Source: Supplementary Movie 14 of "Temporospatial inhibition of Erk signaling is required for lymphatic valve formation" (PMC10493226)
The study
The authors examine how one-way valves of the lymphatic system form in zebrafish, and test the part played by Efnb2-Ephb4-Rasa1 and Erk signalling using mutants and inhibitors.

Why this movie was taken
To compare blood cell movement in the tail of two living fish, at the junction of the caudal heart (CH, outlined at first) and caudal vein (CV); CA is the caudal artery. Left: wild type, gata2:EGFP; epb41b:mCherry. Right: ephb4b mutant (tsu25), lyve1b:DsRed; epb41b:mCherry. Red shows epb41b:mCherry red blood cells; on the right, lyve1b:DsRed, a lymphatic and venous vessel marker, may also be red. No green is visible in the frames checked. Arrows mark the site of the CH-CV lymphovenous valve (LVV). Anterior is probably left, dorsal up. Scale bars 20 µm. Each panel has its own clock: left about 20.6 to 75.8 s, right 0 to 17.4 s. Exact age is not stated (probably juvenile). Ignore the printed sentence below the panels.

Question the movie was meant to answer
How do red blood cells move around the CH-CV junction in each fish, and does this differ between the genotypes?

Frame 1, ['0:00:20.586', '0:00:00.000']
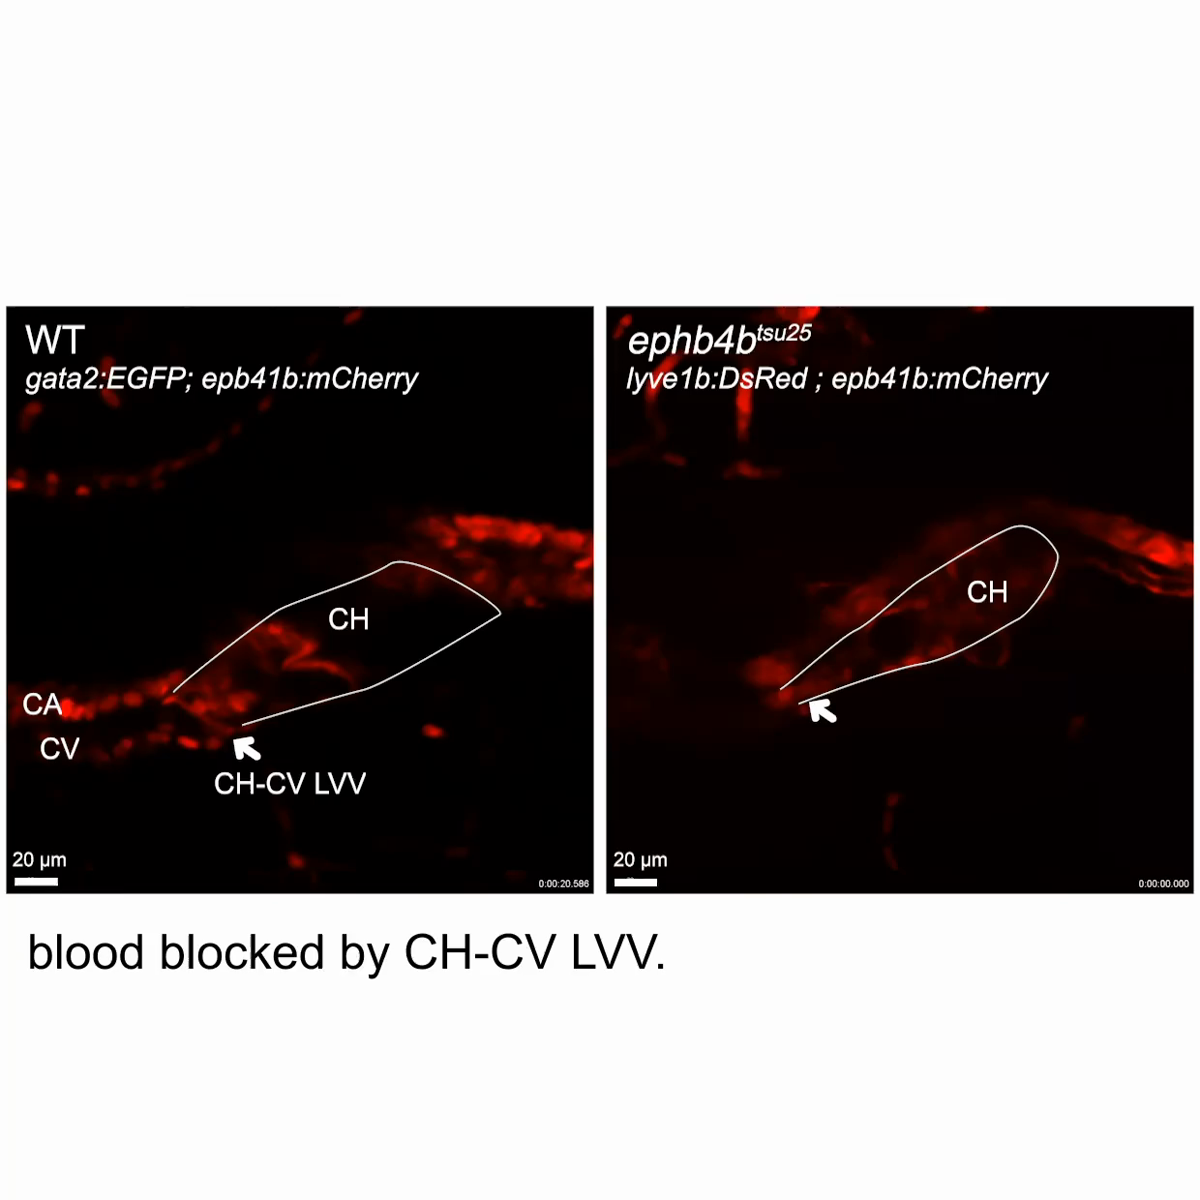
The caudal heart is a pulsatile chamber in the tail that passes the fluid it collects into the caudal vein. For that to work, the junction has to let fluid out of the chamber while stopping venous blood from returning when pressure reverses. The lymphovenous valve at the arrow should do this, probably with endothelial leaflets moved by the pressure difference. Ephb4 is a receptor on endothelial cells, and the mutant tests whether the junction still controls flow when its signalling is disturbed. Red blood cells act as natural flow tracers. Blood inside the chamber is not in itself a leak: another movie of this study is captioned as showing blood cells travelling from the caudal fin through the caudal heart into the vein. What matters is which way cells cross.

In the wild type, epb41b:mCherry cells line up in the caudal artery and caudal vein. Others already lie in the anterior chamber, on the chamber side of a faint oblique line that ends at the arrow. Sharp curved streaks farther in may be folds of the wall, and the chamber behind them is nearly empty.

In the mutant, dimmer signal spreads through most of the chamber, from blood, from lyve1b:DsRed in the wall, or both. The brightest patch near the junction lies just outside the outline, at the end of a vessel along the chamber's dorsal border. One frame cannot show flow direction.

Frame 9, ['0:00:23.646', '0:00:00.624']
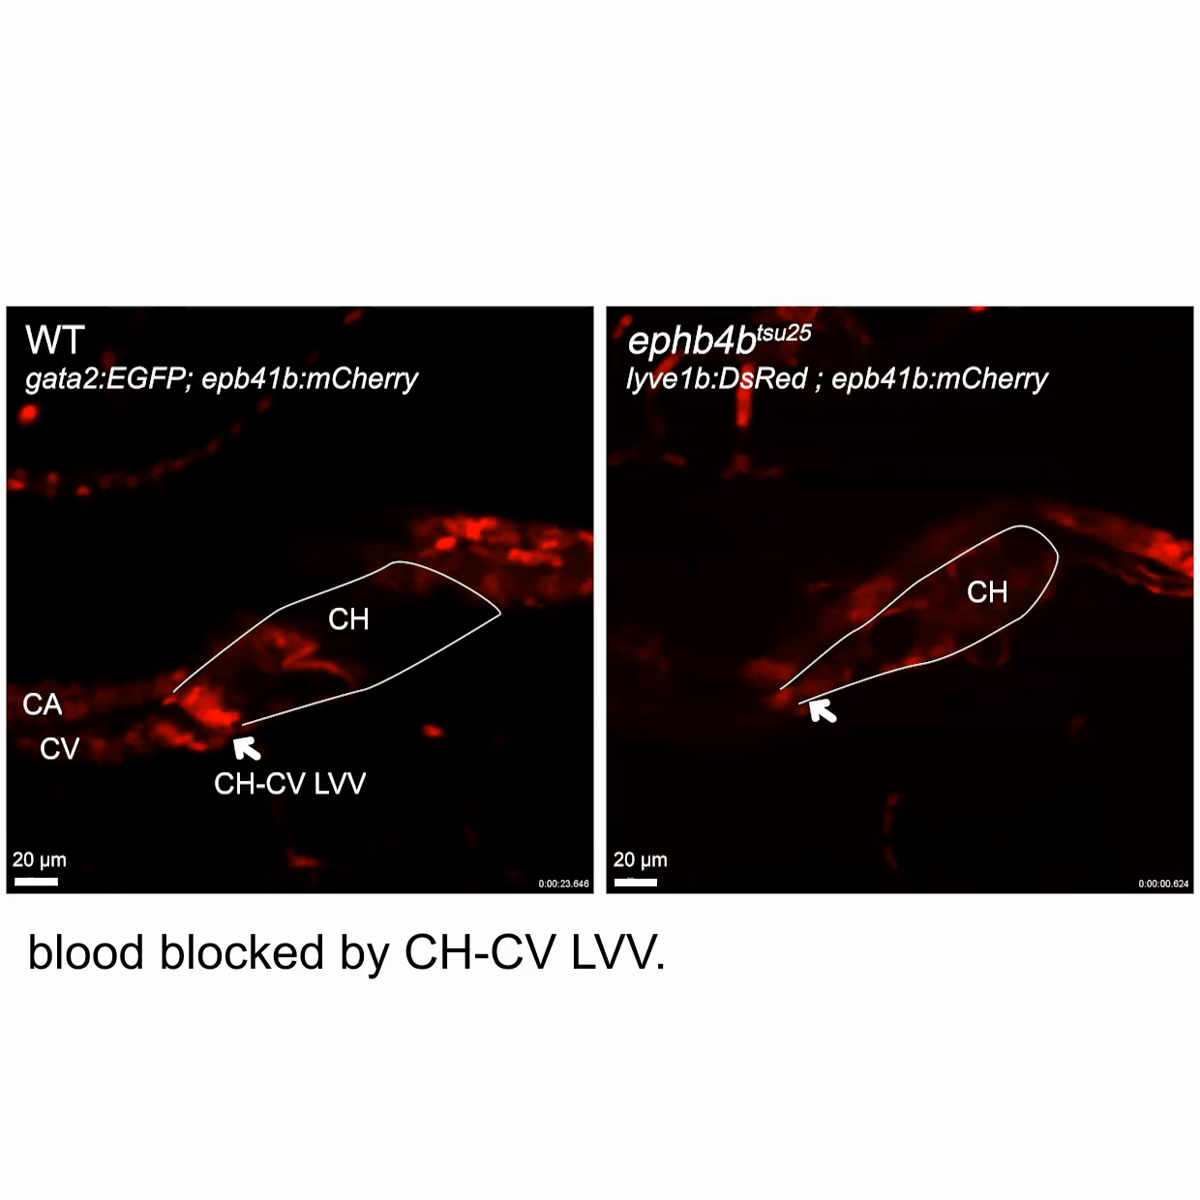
In the wild type, red blood cells pack against the inner, chamber face of the valve site, so blood is being driven toward the outlet from inside rather than held back on the venous side. The epb41b:mCherry signal on the chamber side of the oblique line rises by about half within 0.4 s. Over 3 s the cluster then shifts toward the arrow and gains a sharp edge along the line. Chamber contraction probably presses the cells there while the outlet is still closed or narrow. Cells in the vein stay a separate, much dimmer row below the line, with a dark strip between. How the cells reached the mouth is not seen; they could have come from deeper in the chamber or from another plane. The curved streaks keep their shape, so they are a fixed structure rather than moving cells.

In the mutant, only about 0.6 s passes. The bright patch beside the junction changes shape and dims, but it belongs to the vessel along the dorsal border and reports flow there. Inside the chamber, a small rod-shaped signal near the ventral wall stays put, and no cell crosses yet.

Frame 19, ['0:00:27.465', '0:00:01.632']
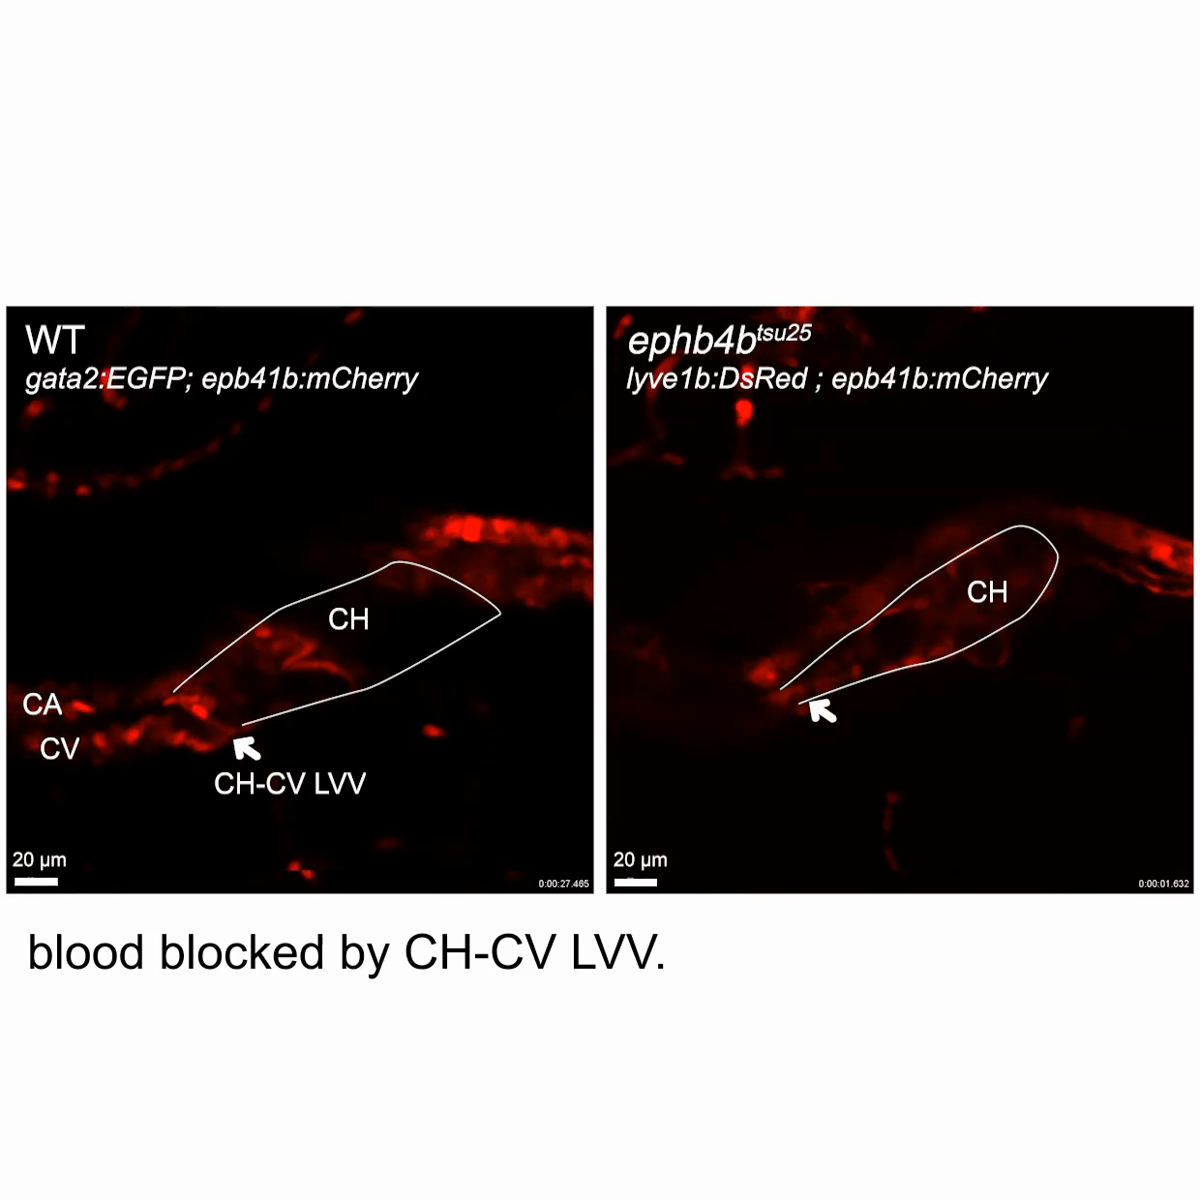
The wild-type chamber mouth empties, starting at the arrow, which is where outflow through the valve would leave. The epb41b:mCherry cluster on the chamber face thins first at the line's arrow end, exposing the line there, and the chamber-side signal falls by almost half. What remains is a band of cells along the anterior part of the line. The vein beside it brightens for a second or two around 25 s and then clears, so some cells may have passed round the free end of a leaflet and been carried off, though none can be followed across and passing venous cells could do the same. No cell is seen moving from the vein into the chamber. A bright spot fades and returns at the dorsal edge of the curved streaks, probably a cell held in that pocket or in an overlapping vessel.

In the mutant, over about 1 s, the rod-shaped signal near the ventral wall moves roughly 4 to 5 µm deeper into the chamber, away from the vein, while the wall structures stay fixed. It is probably a red blood cell, and it is the first movement in the wrong direction for an outlet. The patches that change outside the dorsal outline belong to the neighbouring vessel.

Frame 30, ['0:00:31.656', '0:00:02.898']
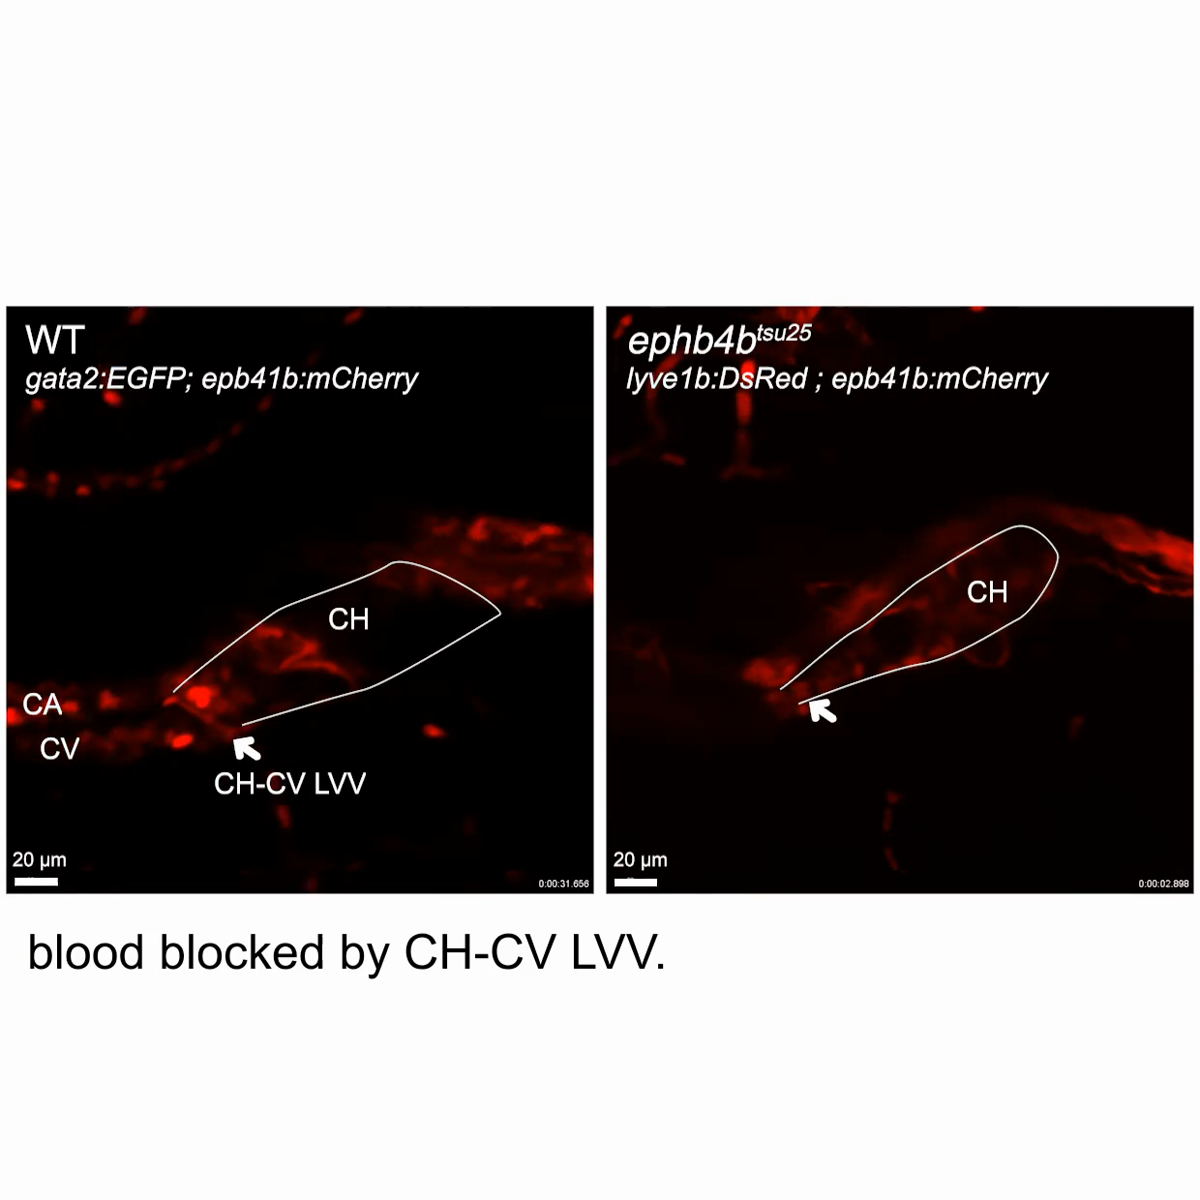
The wild-type mouth clears completely and then receives new blood from the chamber side, with no sign that it comes from the vein. The chamber-side epb41b:mCherry signal reaches a low at about 29 s and exposes the whole oblique line, roughly 32 µm long. Within about 0.8 s a large rounded signal, one or a few cells, appears behind the line and stays for roughly 2 s. The venous side hardly changes meanwhile, so entry from another part or plane of the chamber is more likely than leakage. The line holds its place throughout. It may be a valve leaflet or its rim, seen through bleed-through from gata2:EGFP: gata2a:egfp marks valve leaflets in zebrafish facial lymphatics [PMC9299638], and a z-stack of this study shows a gata2a:EGFP ring where the caudal vein meets the caudal heart.

In the mutant, over about 1.3 s, the rod-shaped cell edges about 1 µm farther in. In the last fraction of a second, signal that had sat at the venous end of the junction spreads past the arrow to between the outline's borders, so more cells are probably starting to enter.

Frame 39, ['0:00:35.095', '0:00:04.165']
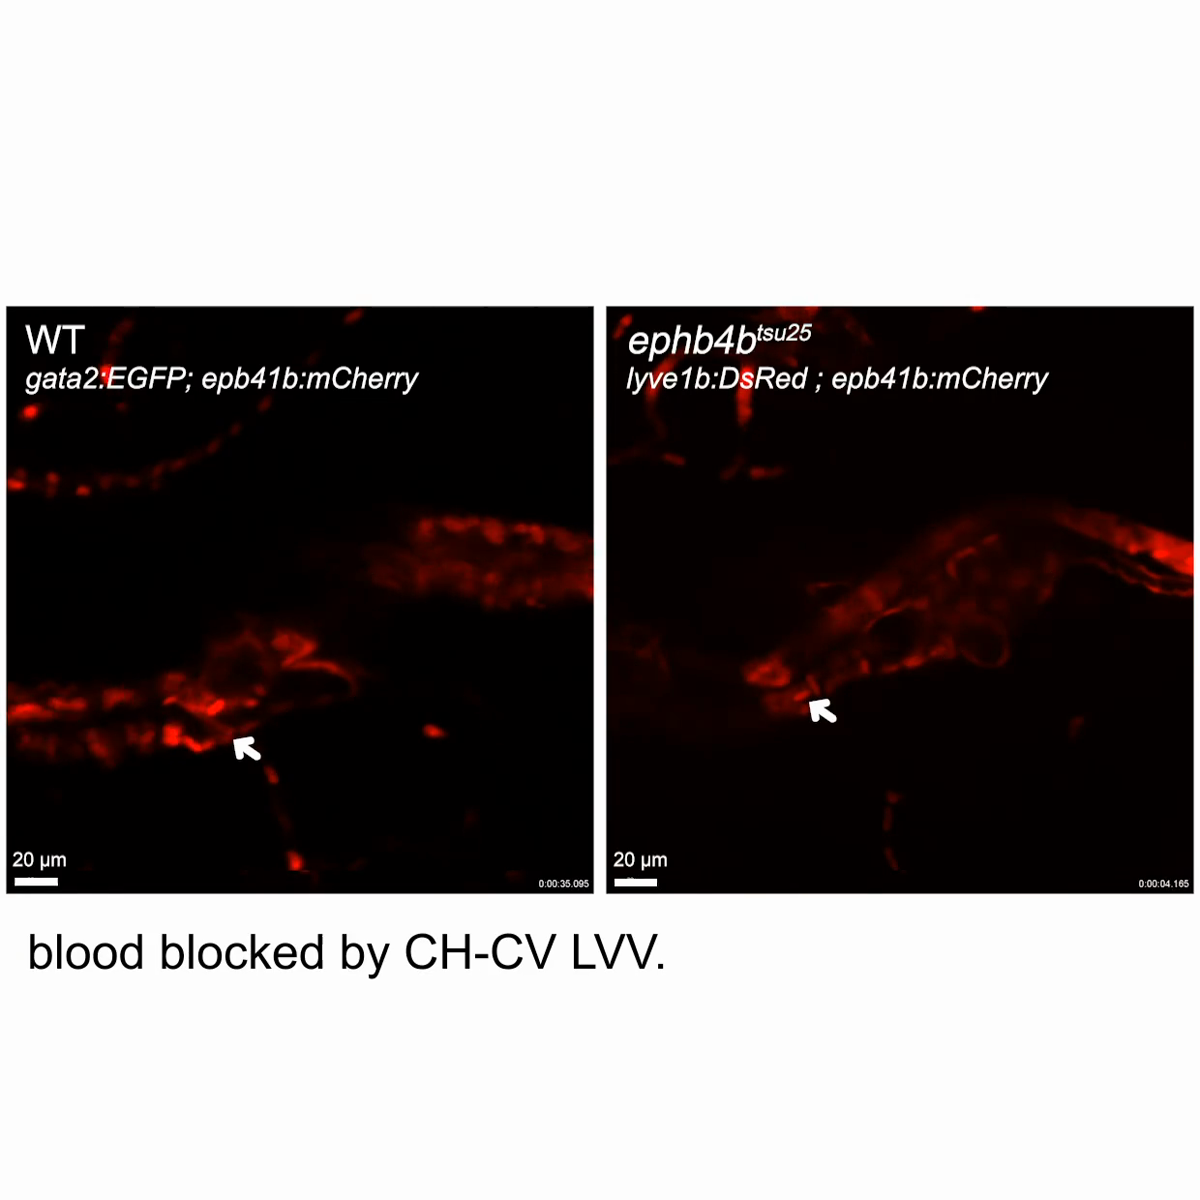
The wild-type chamber delivers more red blood cells to the inner face of the valve, and part of the load then disappears at the arrow. The rounded signal is joined by others until the mouth is packed at about 33.5 to 34 s. The chamber-side signal then falls by about a third within 0.4 s, as expected if cells were let out, though the crossing itself is not resolved. At the same time single epb41b:mCherry cells leave the region of the curved streaks and travel toward the valve; one covers roughly 20 µm in about 1.5 s and stops close to the line. The cells end as two bands, one on the chamber face and one in the vein, and the dark strip between them runs along the line, so it marks the fold. A faint loop of wall joins the streaks, outlining this anterior compartment; the chamber behind it stays dark.

In the mutant, over about 1.3 s, two elongated cells become distinct right at the arrow, between the venous end and the chamber, and the rod-shaped cell moves about 3 µm deeper. The streaks that look brighter deep in the chamber stand out because the drawn outline has just gone, and they do not move.

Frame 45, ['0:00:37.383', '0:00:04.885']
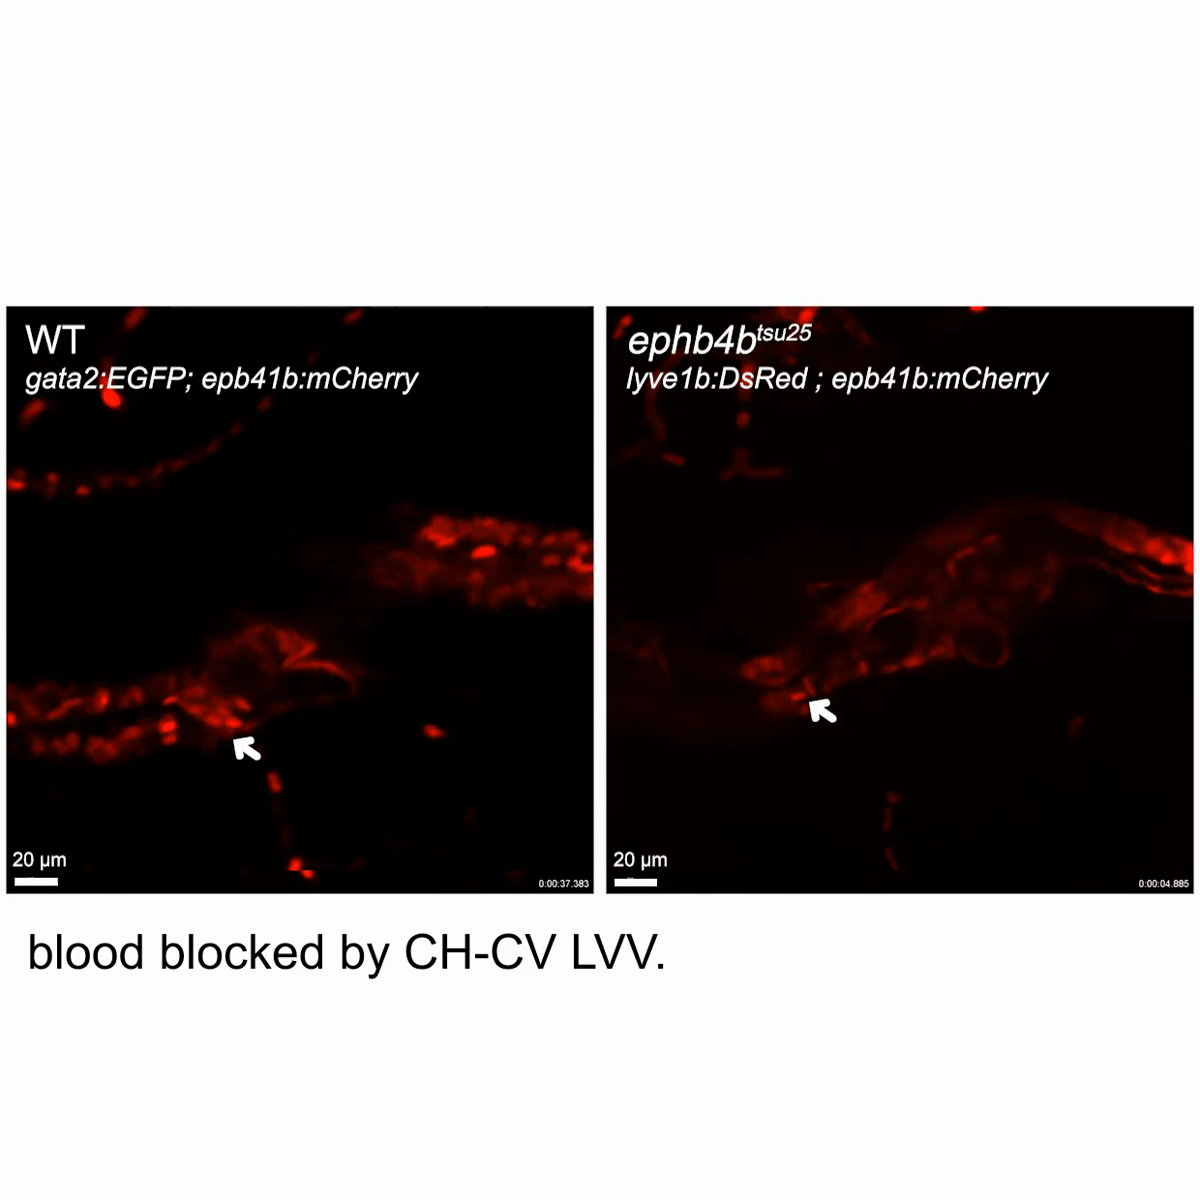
The wild-type chamber keeps feeding the inner side of the valve while the venous stream passes on the other side. Over about 2.3 s, a second epb41b:mCherry cell that came from the curved streaks drifts another 10 µm or so toward the line, and the cells on the chamber face separate into ovals lying along it. The dark strip between them and the venous row persists, as a standing partition would require, although the two groups jostle and come close near the arrow. No cell is seen moving from the vein into the chamber. A bright spot above the curved streaks lasts more than a second and fades, probably a cell pausing in that pocket or passing in an overlapping vessel.

In the mutant, about 0.7 s passes. The two cells at the arrow hold their place or slip back very slightly, and the rod-shaped cell deeper in does the same. The diffuse patch that brightens along the dorsal edge lies in the neighbouring vessel, separated from the chamber by a dark gap, so it does not show inflow. Movement into the mutant chamber therefore comes in steps, with pauses between them.

